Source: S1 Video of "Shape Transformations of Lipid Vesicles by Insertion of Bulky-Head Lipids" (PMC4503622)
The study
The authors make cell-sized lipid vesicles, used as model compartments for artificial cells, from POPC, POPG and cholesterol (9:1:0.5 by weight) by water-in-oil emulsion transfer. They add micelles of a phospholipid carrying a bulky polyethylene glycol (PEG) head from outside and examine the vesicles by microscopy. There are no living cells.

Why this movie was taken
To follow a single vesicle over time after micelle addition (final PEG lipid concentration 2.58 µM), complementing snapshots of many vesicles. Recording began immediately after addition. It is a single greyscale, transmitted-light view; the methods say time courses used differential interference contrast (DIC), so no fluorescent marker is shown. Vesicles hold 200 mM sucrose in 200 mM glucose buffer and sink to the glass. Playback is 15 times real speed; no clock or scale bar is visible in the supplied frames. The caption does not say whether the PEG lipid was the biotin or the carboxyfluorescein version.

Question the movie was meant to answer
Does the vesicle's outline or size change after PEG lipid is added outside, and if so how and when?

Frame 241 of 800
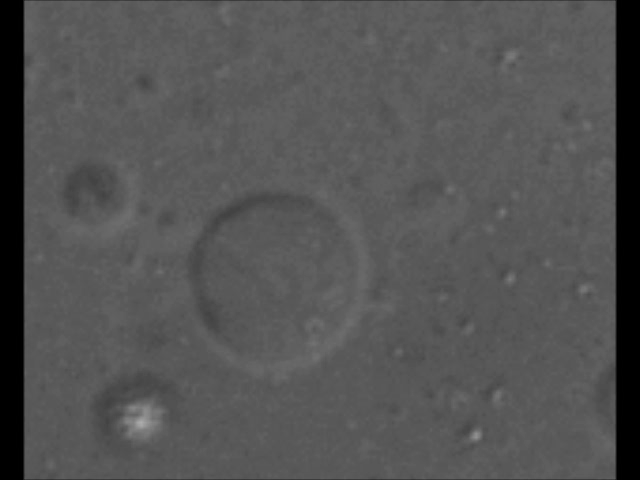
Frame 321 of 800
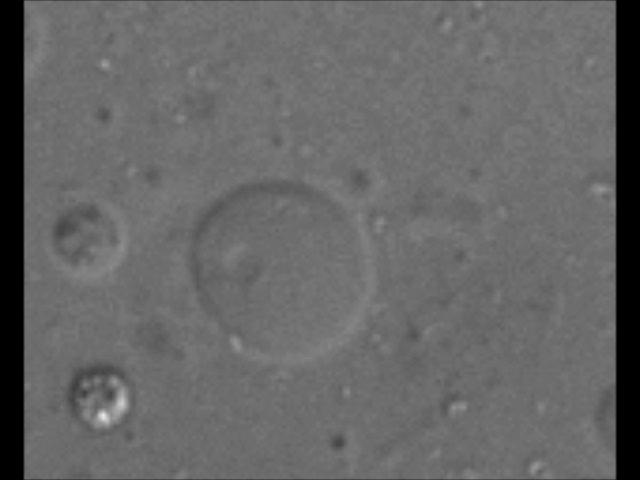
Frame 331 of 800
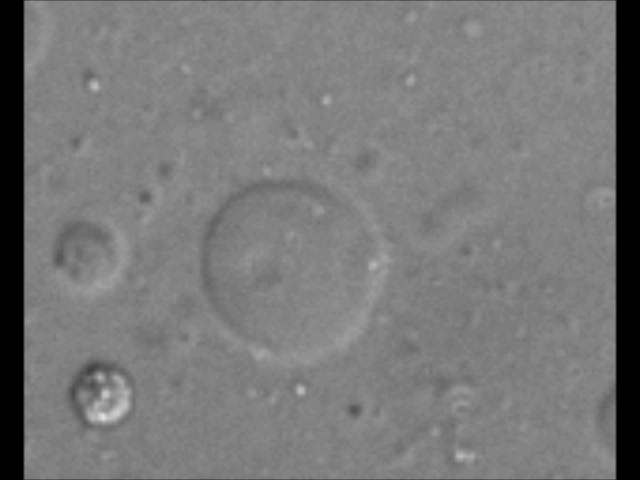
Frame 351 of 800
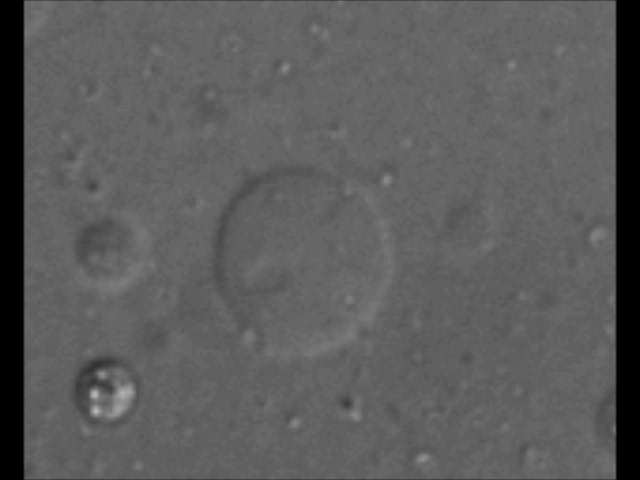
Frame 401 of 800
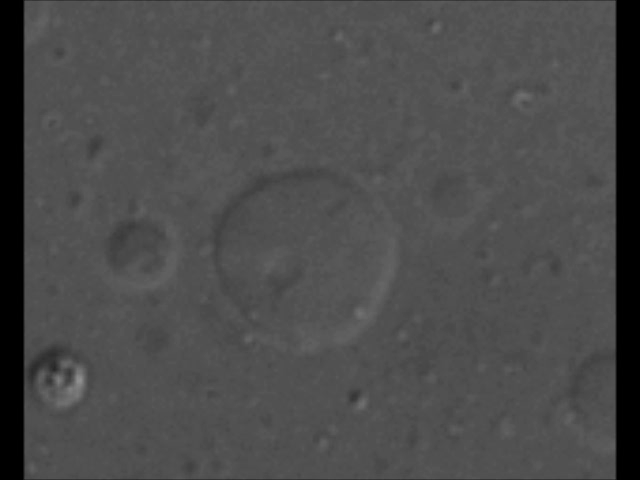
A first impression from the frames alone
A hidden inward membrane structure may have opened out and supplied the slack in one step. Frames: a soft body in the lumen changes between streak, ring and disc but travels with the vesicle from about frame 271 to 401. It is absent by frame 429, when the vesicle is suddenly wider and floppy. Before 401 the vesicle shows only brief elongations of about 6-8%. Established: an excess of outer-leaflet area disfavours inward buds or tubes and favours outward curvature. Inference: PEG lipid may have destabilised a pre-existing inward bud or tube whose neck opened, returning stored membrane to the surface. PEG lipid would then act mainly by changing preferred curvature, and the sudden onset would be a release of stored area rather than slow insertion. A focus shift could make the body vanish and could also explain part of the widening.

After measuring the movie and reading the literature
Vesicle loses inner pocket and goes slack together
In one filmed lipid vesicle, a small soft pocket inside disappears and the vesicle turns wider and floppy within the same 5-second step, as if the pocket's membrane had opened onto the surface, although the opening itself was not seen.

This is one event in one vesicle, with no second movie, no untreated movie and no membrane or bath dye. Whether a neck opened, and whether PEG lipid caused it, could not be tested.

What is seen is clear. The movie is about 80 images of 10 repeated frames, about 5 s apart when matched to Fig 2. In 13 of 13 images from 285 to 405 a soft body lies in the left part of the lumen, changing between streak, ring and disc. In the next image it is gone, and 0 of 16 images to 565 show anything comparable; a null of 660 lumen sites never reaches its contrast. In that same image the vesicle widens: equivalent radius is flat at 86.7 +/- 1.4 px, reads 96.1 in image 415, then stays at 98.3 +/- 1.1 px. A step fits much better than a line and a second contour method agrees. The left neighbour keeps its size and edge contrast, so a refocus is unlikely.

What was the body? Its DIC shading is reversed in 13 of 13 images, whereas the later out-bud (8 of 8), the left neighbour (6 of 6) and the out-of-focus right neighbour (4 of 4) are normal. Against this, the fit for the right neighbour at 505-605 was unreliable, 4 of 6 reversed. I infer contents thinner than the sucrose lumen, such as glucose bath fluid. Turning the sphere into a disc at constant volume needs 1.3-4.1% more membrane, a sphere of radius 10-17 px; the body's fitted radius has median 15.6 px. An inward bud that opened onto the surface is my best explanation (about 0.55). The main rival is that flattening carried the body out of focus; a sealed inner vesicle lost through a pore is also possible.

Two parts of the first reading fall. The body's appearance near 271 coincides with a focus change, so its birth cannot be dated. And the release cannot supply all the slack: the later rod needs roughly 8% excess area and the out-bud exceeds 20 px in radius, so insertion or water loss must continue.

The paper shows this vesicle only at 0, 235, 300 and 375 s, credits insertion, calls the change gradual and never mentions the body. Figs 3, 5 and 7 cannot test for a step. The nearest paper opened, PMC6081385, reports PC/PG vesicles losing inward protrusions and becoming floppy over a day. What remains new is one fast, time-resolved case after PEG-lipid addition: a new case of a known kind.

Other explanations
(a) The vesicle relaxes into a disc by another route and its flattening carries the body out of the focal plane (0.22). For: one focal plane; body first seen near a focus change. Against: seen in 13 of 13 images before and 0 of 16 after; neighbour focus does not jump. Untested: z-stack.
(b) A sealed inner vesicle of bath fluid leaves or bursts through a transient pore, with some lumen loss (0.12). For: same reversed shading; the paper itself suggests pores; main-rim contrast falls from 0.073 to 0.061-0.069 after the step. Against: area match would be coincidence; a free lighter vesicle should rise to the top centre but the body sat off-centre for over 60 s (inference).
(c) Continuous PEG-lipid insertion with the body irrelevant (0.08). Against: flat, step, flat radius. For: further excess area after about frame 535.
(d) Focus or stage artefact only (0.03). Against: neighbour control and later axis ratios of 1.2.
(e) Oil droplet or sucrose vesicle above or below: disfavoured by 13 of 13 reversed shading, subject to the right-neighbour caveat.

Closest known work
Nearest: PMC6081385 (opened, passages). PC/PG vesicles with inward buds and tubes look spherical and tense; after 26 h most protrusions are gone and vesicles often fluctuate. Same: inward protrusions go with hidden area, and their loss with slackness, in PC/PG membranes. Differs: population over a day, electroformed, no lipid added. Left as new: one time-resolved event, about 5 s, after PEG-lipid addition.
PMC10859933 (opened, passages): spherical invaginations after osmotic deflation, some returning area on re-swelling; different trigger.
PMC8564416 (opened, passages): lumenal nanotube reservoir retracted by pipette tension.
PMC6096984 (opened, passages): light-driven outward buds that are readsorbed.
PMC8785185 (opened, passages): abrupt osmotic sphere-to-prolate change and inner daughters of bath fluid; opposite direction.
PMC9224789 (opened, keyword passages only): review, nothing matching found.
PMC10598287 (not opened, abstract): lysolipid asymmetry gives outward budding.

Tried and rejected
Dating the body's birth to frame 271: rejected, focus changes there. Shading by matched-filter extremes and by best value in a search box: ambiguous because both signs occur around small objects; replaced by a sign-free circle fit, clear for body, out-bud, left neighbour and defocused right neighbour but unreliable for the right neighbour at 505-605. Absolute volume and area after frame 575: contour lies inside the rim, values biased low; out-bud fits also slightly small. Release as the sole source of slack: rejected by the area budget.

